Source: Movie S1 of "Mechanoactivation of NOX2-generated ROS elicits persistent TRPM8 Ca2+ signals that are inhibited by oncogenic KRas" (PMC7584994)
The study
The authors mechanically stimulate sheets of cultured human breast epithelial cells growing on substrates of defined stiffness, image intracellular calcium, and test what controls the response and whether cancer-related mutations alter it.

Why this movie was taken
It illustrates the stimulation method. Untransformed, nontumorigenic MCF10A cells are plated as a monolayer on a very soft substrate (0.2 kPa) and loaded with the calcium-sensitive dye Fluo-4 (green, brighter when calcium rises). A blunt, fire-polished glass microprobe with a rounded end about 160 µm wide is pressed onto the monolayer outside the scanned area, then moved across the field in the x direction once confocal time-lapse imaging begins. Left panel: Fluo-4 fluorescence. Right panel: transmitted light (DIC) view of the same field; the paper does not explain the blue colour in this panel, and it may be a display artefact. No drug treatment is mentioned. The printed clock runs from 0 to about 6 min 23 s. Scale bar 200 µm.

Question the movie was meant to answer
Does intracellular calcium change when the probe is moved across the cells and, if so, where, when and for how long?

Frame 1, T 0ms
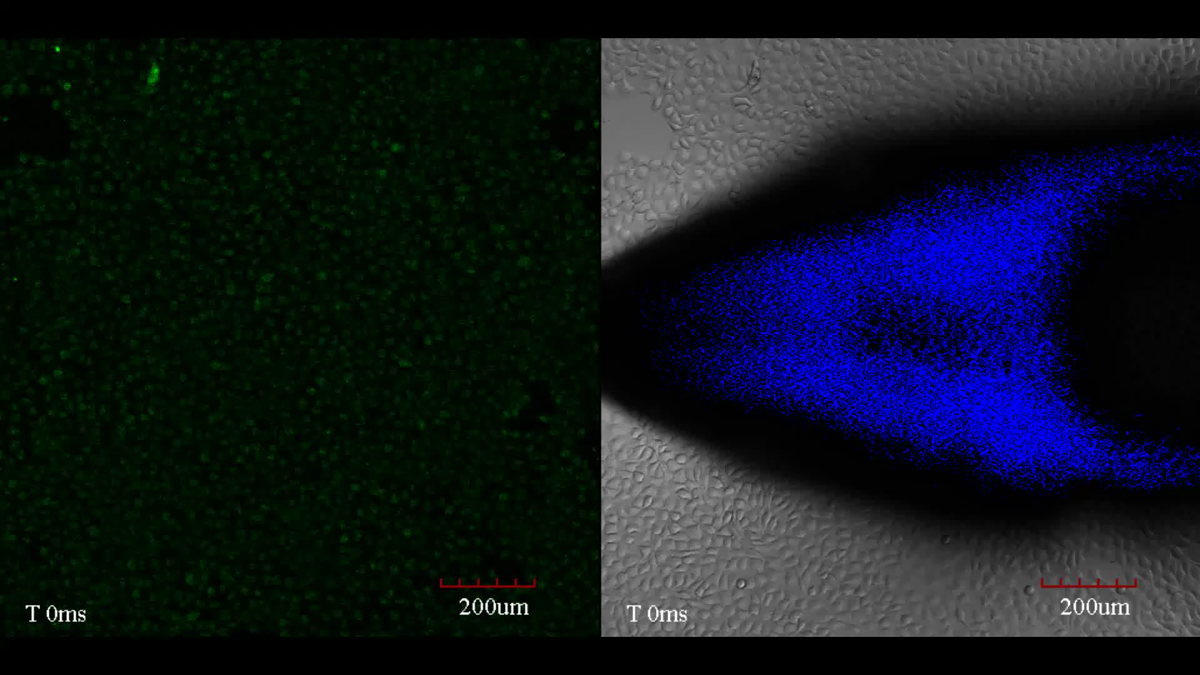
The MCF10A cells form a nearly continuous epithelial sheet, broken by a few cell-free gaps, on a 0.2 kPa gel that is softer even than breast fat (1.7 to 3.3 kPa by magnetic resonance elastography, PMC8438294). Resting epithelial cells generally hold cytosolic calcium near 100 nM, thousands of times below the medium, because pumps in the plasma membrane and endoplasmic reticulum (ER) keep removing it. In other cells, deformation can break that balance by opening stretch-sensitive channels, or by releasing ATP that acts on neighbours' P2 receptors and frees ER calcium through IP3. Gap junctions can also carry signals between cells. Which of these routes operates here, if any, is open; this movie asks whether shear from the probe raises calcium at all, and where and for how long.

At time zero the sheet is quiet: Fluo-4 is dim and fairly even, consistent with low resting calcium, although a single-wavelength dye gives no absolute concentration. The transmitted view shows the probe's tapering shaft over the middle of the sheet, with its contact end apparently just beyond the field. Cells beneath the shaft are no brighter than those beside it, so having the glass overhead is not visibly exciting them. One isolated bright cell or small cluster near a gap may be spontaneously active, damaged or overloaded with dye; a single frame cannot tell.

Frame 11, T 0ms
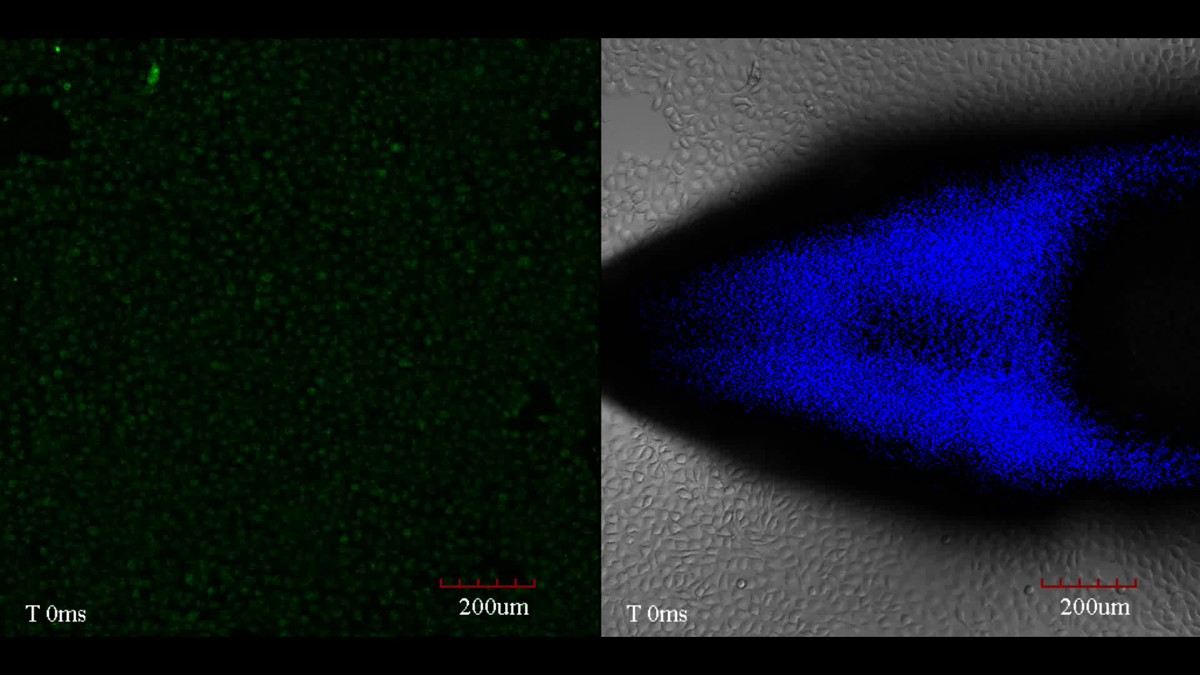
The MCF10A sheet shows no calcium response, and the printed clock still reads 0 ms, so this is probably the first scan held on screen. It therefore cannot show that the resting state is stable, or whether the one bright cell or cluster is flickering or permanently bright.

The starting state is still informative. By the method described, the probe was already pressed onto cells outside the field before scanning began, yet Fluo-4 stays dim right up to the edge nearest its tip. Either steady indentation sends no lasting calcium signal into these neighbours, or an earlier rise faded before imaging as pumps cleared the calcium. In other cells, mechanically evoked calcium rises often subside within tens of seconds to minutes, so both are plausible. The probe has not visibly moved, so the sheet's response to shear remains untested.

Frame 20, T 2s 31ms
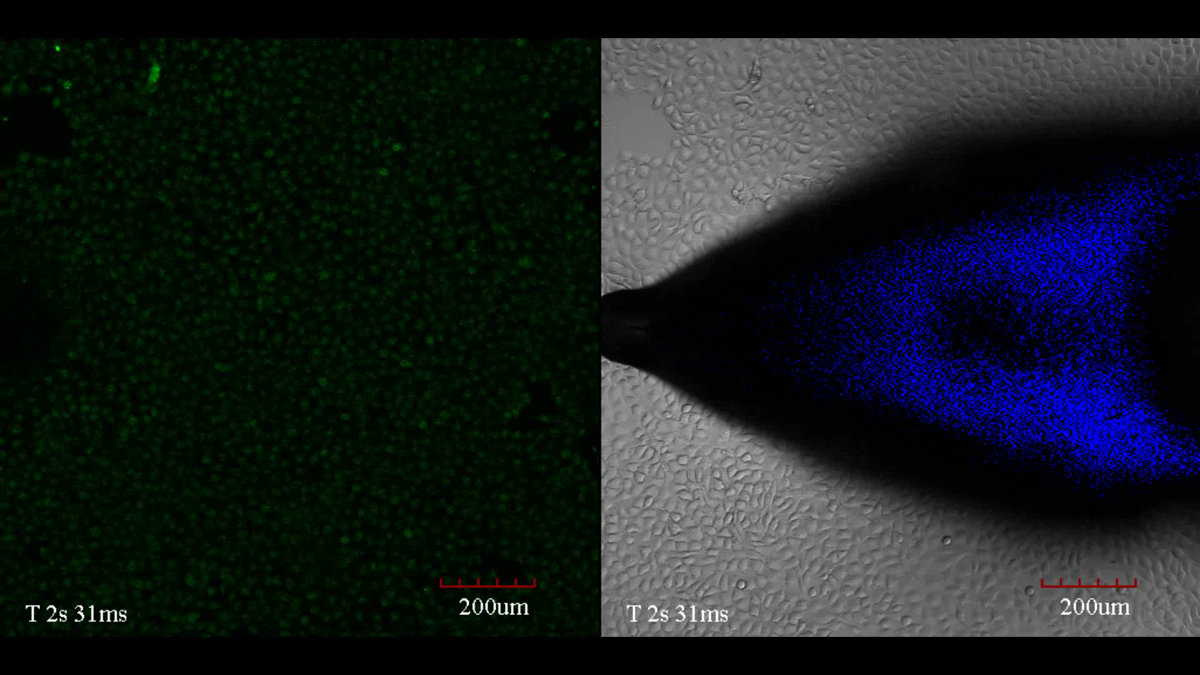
The probe is now dragging across the MCF10A sheet, but the cells have not answered with a clear calcium rise. Between these two scans, about 2 s apart, the shaft shifted by somewhat under 200 µm and its narrow end entered the field. A patch of cells there has gone dark in Fluo-4. A fall in already low resting calcium is unlikely to explain this. The blunt tip has probably pushed the cells into the very soft gel, out of the focal plane, though tearing or dye loss is possible; either way, calcium in the contacted cells cannot be read here.

Cells bordering the patch stay near baseline, so no strong signal has reached them yet. Direct channel opening can raise calcium within a second or so, while ATP release and IP3 often take several seconds, so a delayed response remains possible. The isolated bright cell or cluster persists, arguing against a very brief spike.

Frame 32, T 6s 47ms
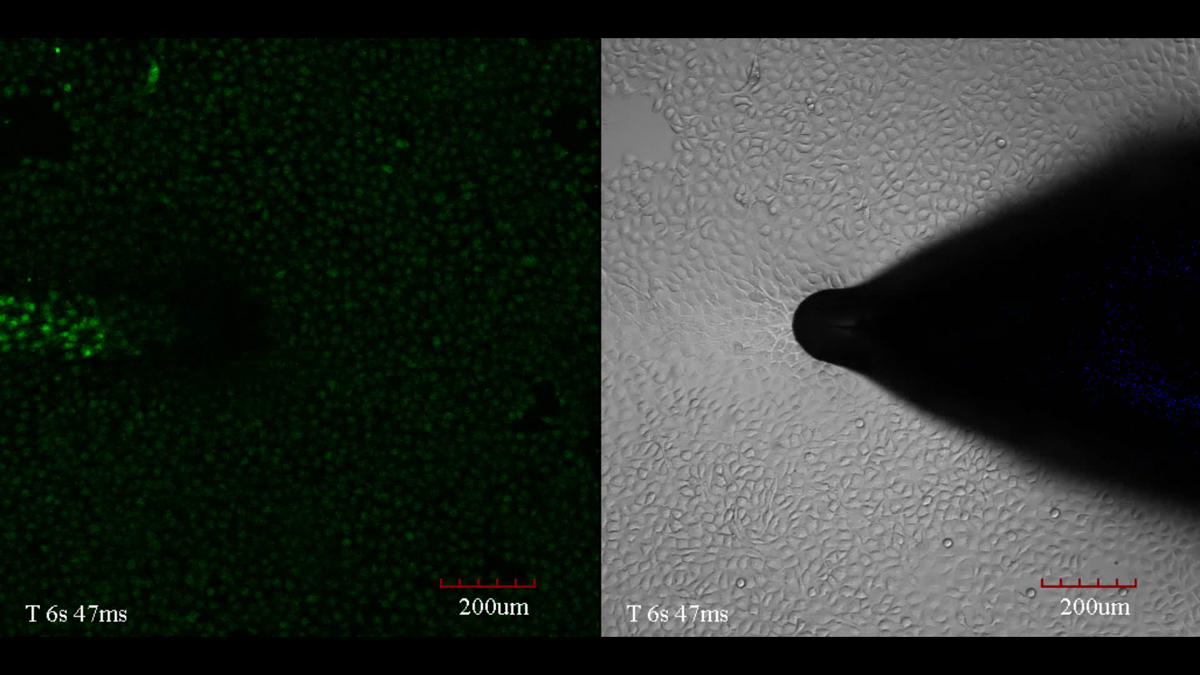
The MCF10A cells now answer shear with a calcium rise, but only along the strip the probe has crossed. The tip advances at roughly 100 µm/s, and Fluo-4 brightens in its wake, faintly at about 4 s and strongly by 6 s. The lit strip is about as wide as the tip, and cells beside it stay near baseline, so contact or strong local strain, rather than a wave spreading between cells, sets the response so far.

The dark patch travels with the tip and cells in its track reappear bright, so displacement out of focus is more likely than the tearing or dye loss I considered earlier. Cells just behind the tip are drawn out toward it, showing that the soft gel and sheet are still stretched, yet they remain dim. Calcium may therefore lag contact by a second or two, or rise as cells recoil; defocus could hide an earlier onset. Stretch-gated entry and local ATP signalling to ER stores both remain possible.

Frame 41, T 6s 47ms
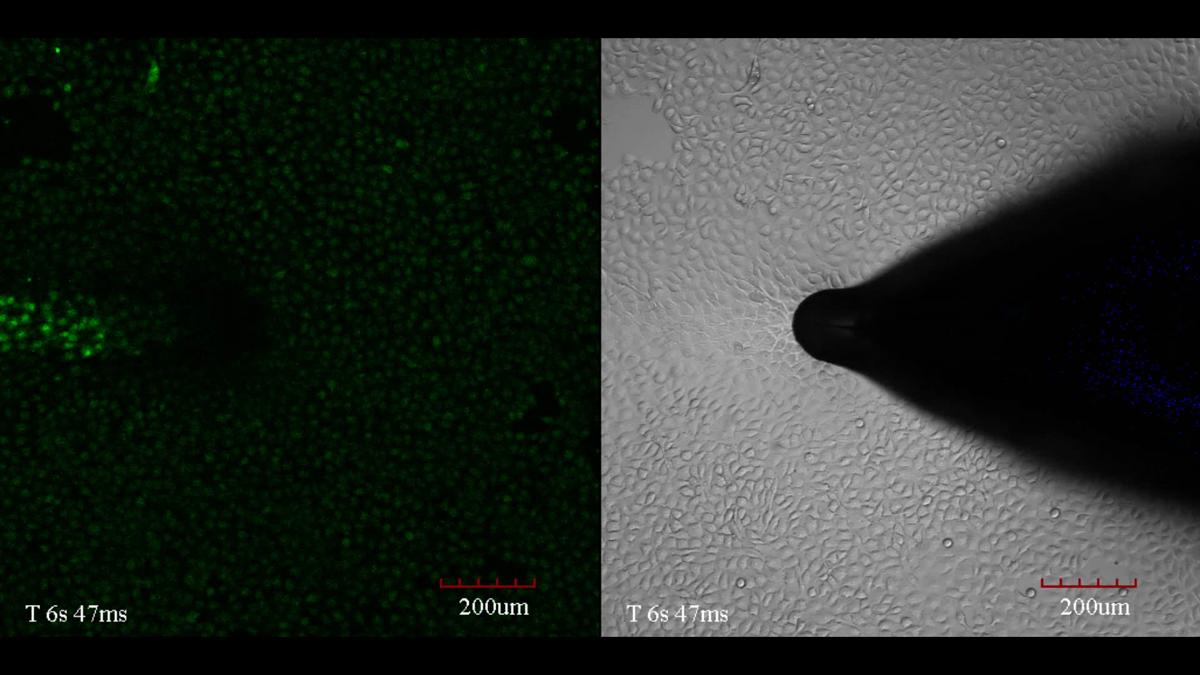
The MCF10A sheet shows no new response, because the clock still reads 6 s 47 ms and this is the same scan held on screen. It cannot tell us whether calcium is still rising, has levelled off or is being cleared.

The scan still holds a rough time axis, since cells farther behind the moving tip were touched earlier. Fluo-4 is bright in the earliest-touched cells and falls off toward the tip, with the bright front trailing the glass by about 150 to 200 µm. At the estimated tip speed that is a delay of under 2 s, though stretched gel and defocus make it approximate. Such a delay would fit either channel entry building up or a fast store release. Within the strip, bright cells sit beside much dimmer ones, so the response is uneven, perhaps because local strain, channel or receptor number, or dye loading differs between cells.

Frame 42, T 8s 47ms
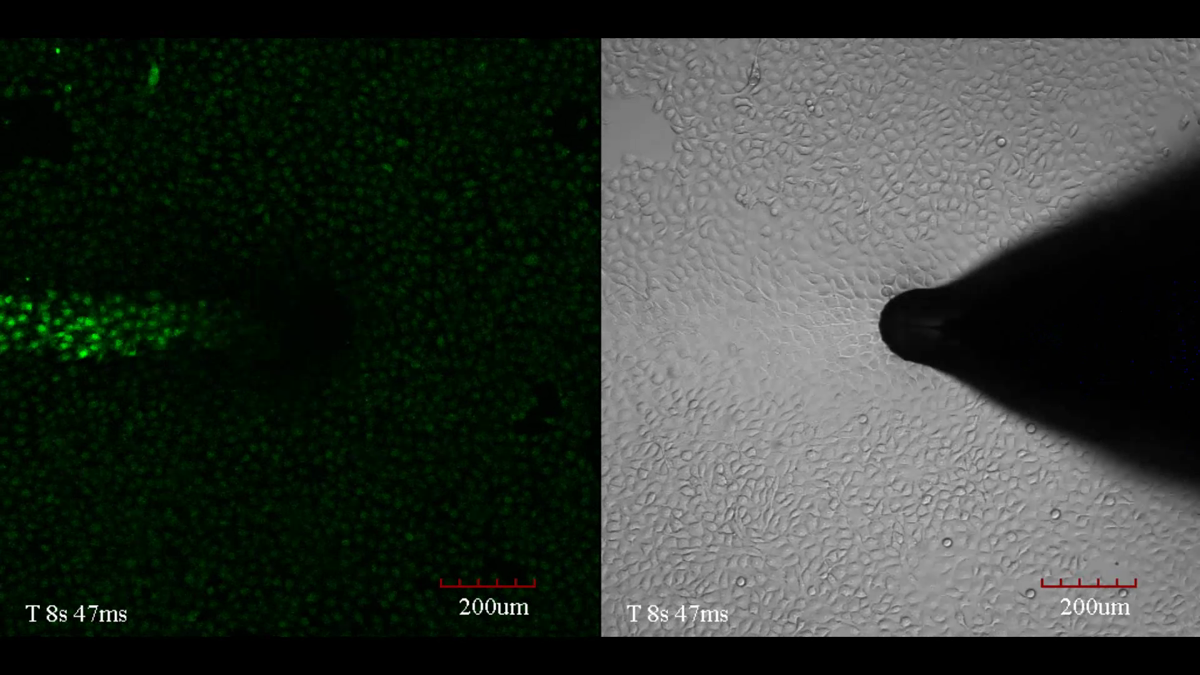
The MCF10A cells switch on calcium one after another as the probe passes, each after a similar delay. Over 2 s the tip advanced about 180 µm and the Fluo-4 front advanced by about as much, keeping its gap of roughly 150 to 200 µm, or about 2 s at this speed. A signal spreading independently between cells need not match the glass, so this supports each cell responding to its own deformation.

The newly bright cells include those that were drawn out behind the tip at 6 s and have since partly recoiled, so a fixed delay after contact still cannot be separated from a response to release of strain. No tear is evident in the track, and these cells retain bright dye, arguing against widespread rupture, though small membrane wounds could be missed.

Cells touched earlier remain bright, with no clear recovery, while the strip's sides have not visibly widened. Any diffusible ATP or gap-junction signal is therefore still too weak or slow to recruit many neighbours.

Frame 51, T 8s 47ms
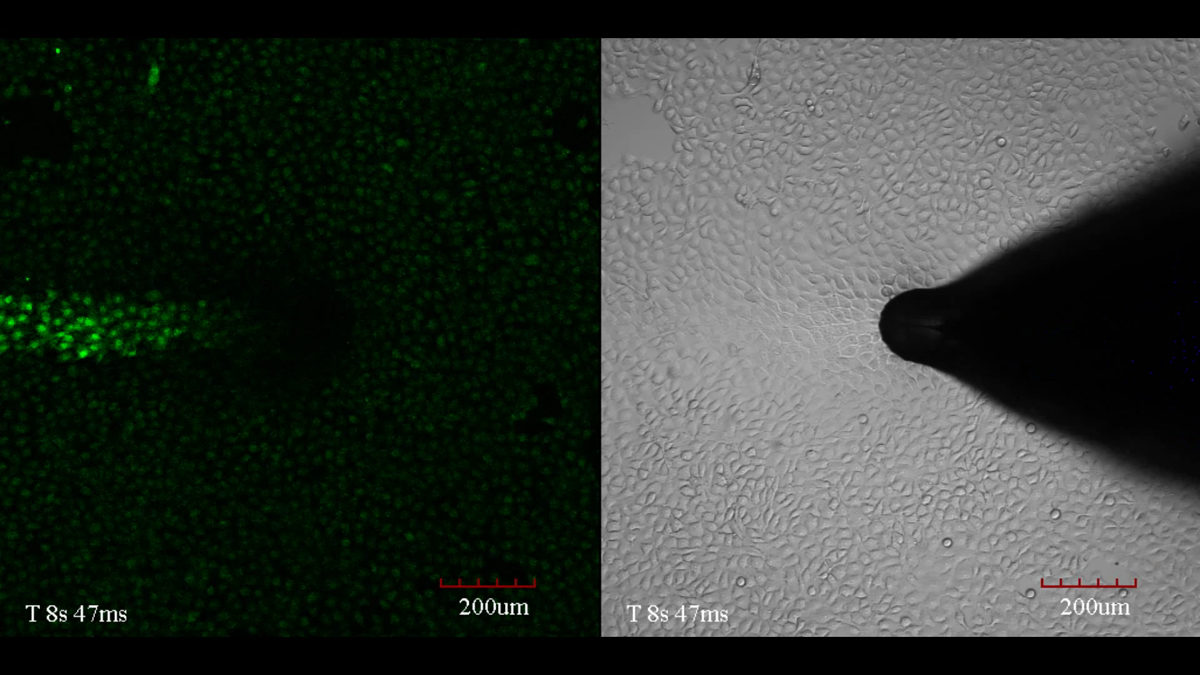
The MCF10A sheet shows no new response: the clock still reads 8 s 47 ms, so this is the same scan held on screen, and it says nothing about whether calcium is still rising or being cleared.

The scan does suggest that the response has a mechanical threshold. The Fluo-4-dark zone around the tip, where cells are probably pushed out of focus, is roughly twice as wide as the glass, yet the bright strip behind it is no wider than the tip, about 130 µm. Cells flanking the strip, which presumably went through the outer part of this depression as the tip passed, have returned to focus at baseline. Gentle bending with the gel therefore seems insufficient, whereas direct contact, with its larger strain or surface shear, triggers the rise. A high activation threshold in mechanosensitive channels or ATP release confined to touched cells could each explain this; slower recruitment of the flanks is still possible.

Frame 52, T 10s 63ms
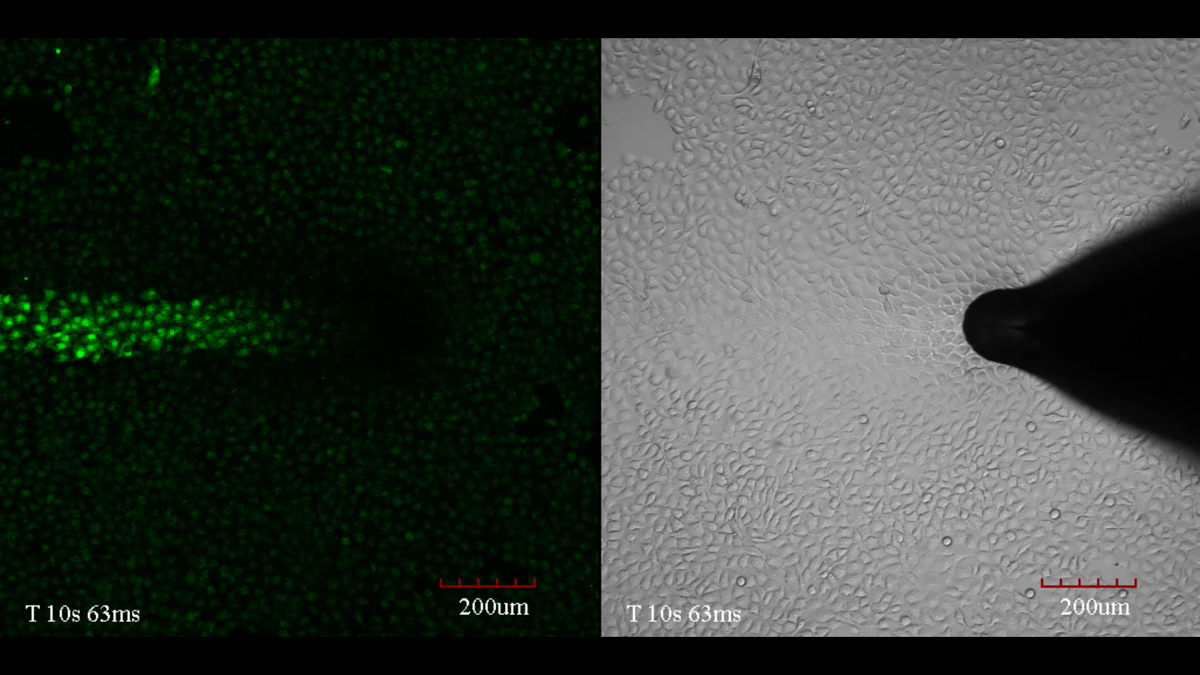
The touched MCF10A cells keep responding in sequence, and each cell's calcium takes several seconds to build. Over 2 s the tip moved about 175 µm and the Fluo-4 front kept pace. Cells faint at the leading end of the strip at 8 s are now clearly brighter, with newly faint cells ahead of them. The first faint cells lie about 100 µm behind the rear edge of the glass, about 1 s after it left them, while strongly lit cells lie 150 to 200 µm behind. Contact begins farther forward, under the rounded tip, so the true delay from first contact is probably a second or so longer.

A rounded cell beside the tip at 8 s is almost where it was, so the glass probably slides past anchored cells rather than carrying them along. Cells just behind the tip are still distorted.

This gradual rise fits sustained channel entry or ATP-driven store release, though refocusing of recoiling cells may contribute. Earlier-touched cells stay bright without clear clearance, and the flanks remain near baseline, so spread to neighbours is still not evident.

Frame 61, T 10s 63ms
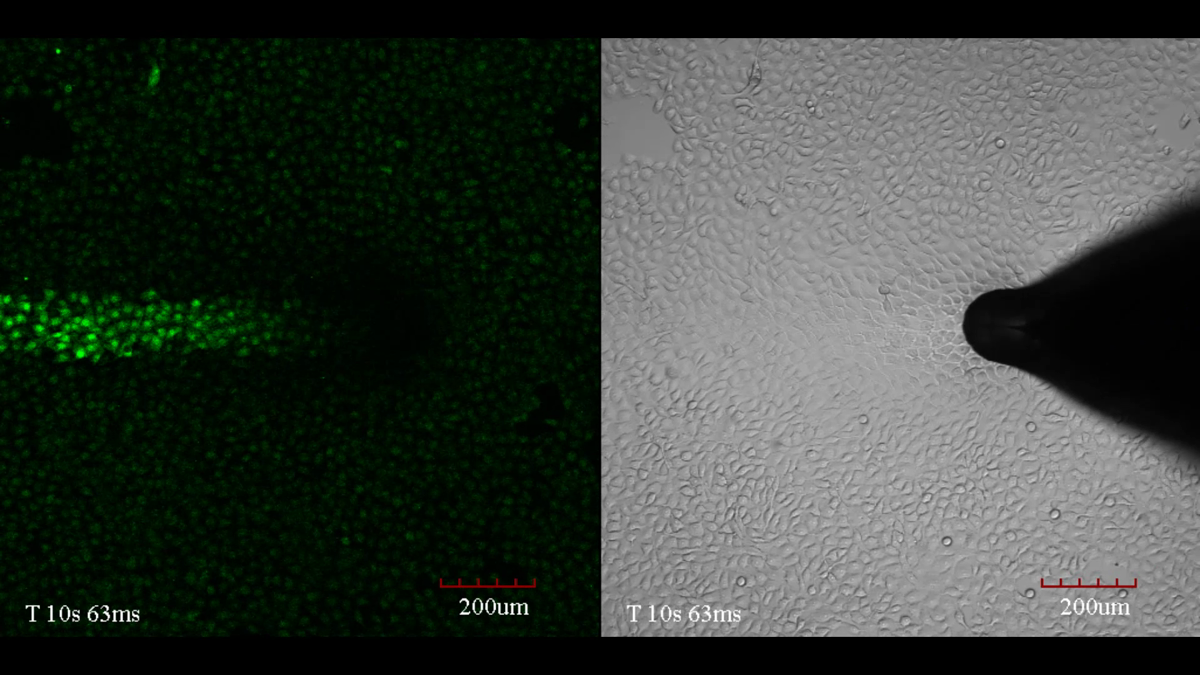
The MCF10A sheet shows no new response: the clock still reads 10 s 63 ms, so this is the same scan held on screen, and it cannot show whether calcium in the touched cells has peaked.

The sides of the strip do put a limit on cell-to-cell signalling. The first-touched cells have been strongly bright in Fluo-4 for about 4 s, yet the boundary is still sharp to within about one cell, with bright cells lying next to baseline ones. In skin and cochlear epithelia, damage-evoked calcium waves start at roughly 10 to 25 µm/s, then slow and, in skin, stop within about 70 µm (PMC10899329). Even such a short-range wave should have recruited a few rows of neighbours by now, as cells here lie about 20 µm apart. MCF10A cells here are therefore probably not passing on a regenerative signal. Gap junctions may be few or closed, or any ATP released may be diluted or broken down before reaching an effective level next door. A slower or weaker spread remains possible.

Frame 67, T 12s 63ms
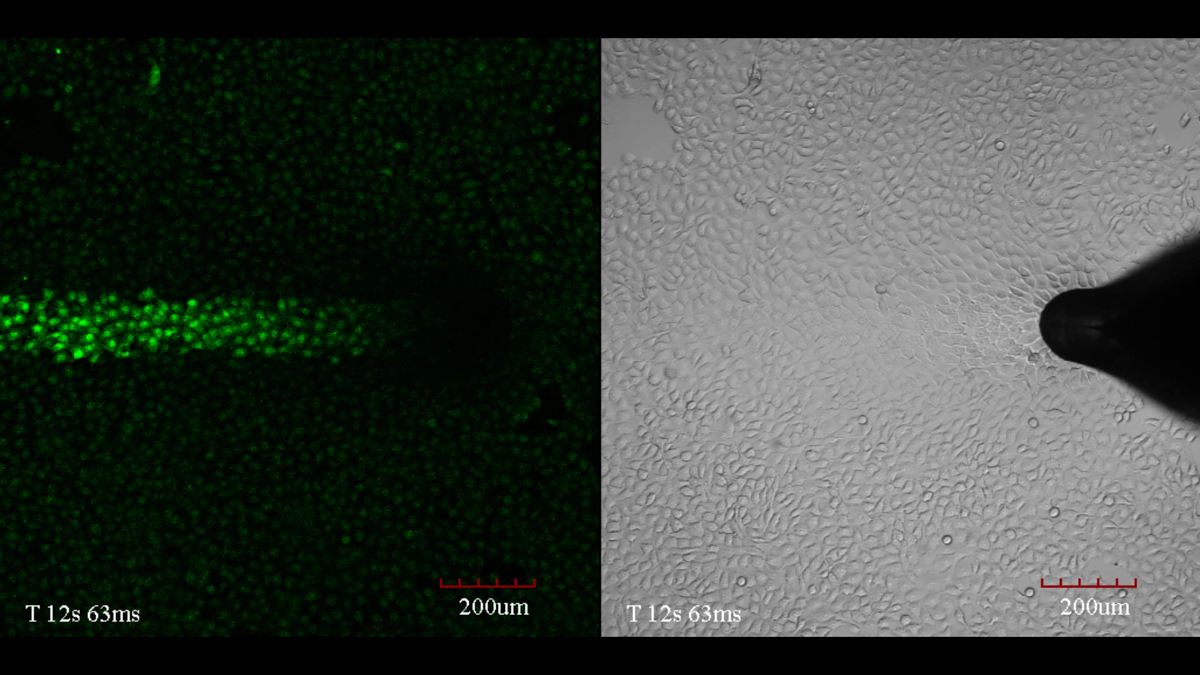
The touched MCF10A cells keep switching on in sequence, and some appear to start before they have fully recoiled. Over 2 s the tip moved about 160 µm, and the Fluo-4 front followed at a similar pace, roughly 100 to 130 µm behind the glass. Cells drawn out toward the tip in the transmitted view extend farther back than that, so the rearmost distorted cells overlap the faintly lit end of the strip. Complete release of strain therefore seems unnecessary; contact, stretch or the start of recoil could still be the trigger.

Cells at the trailing edge are pulled into radiating lines, probably because adhesion or friction with the glass hauls on the sheet. A dark rounded body there may be a loosened cell or debris, so local damage is possible.

Cells faint at 10 s are now bright, the earliest-touched remain high, and the flanks are still near baseline. Recovery evidently takes much longer than onset.

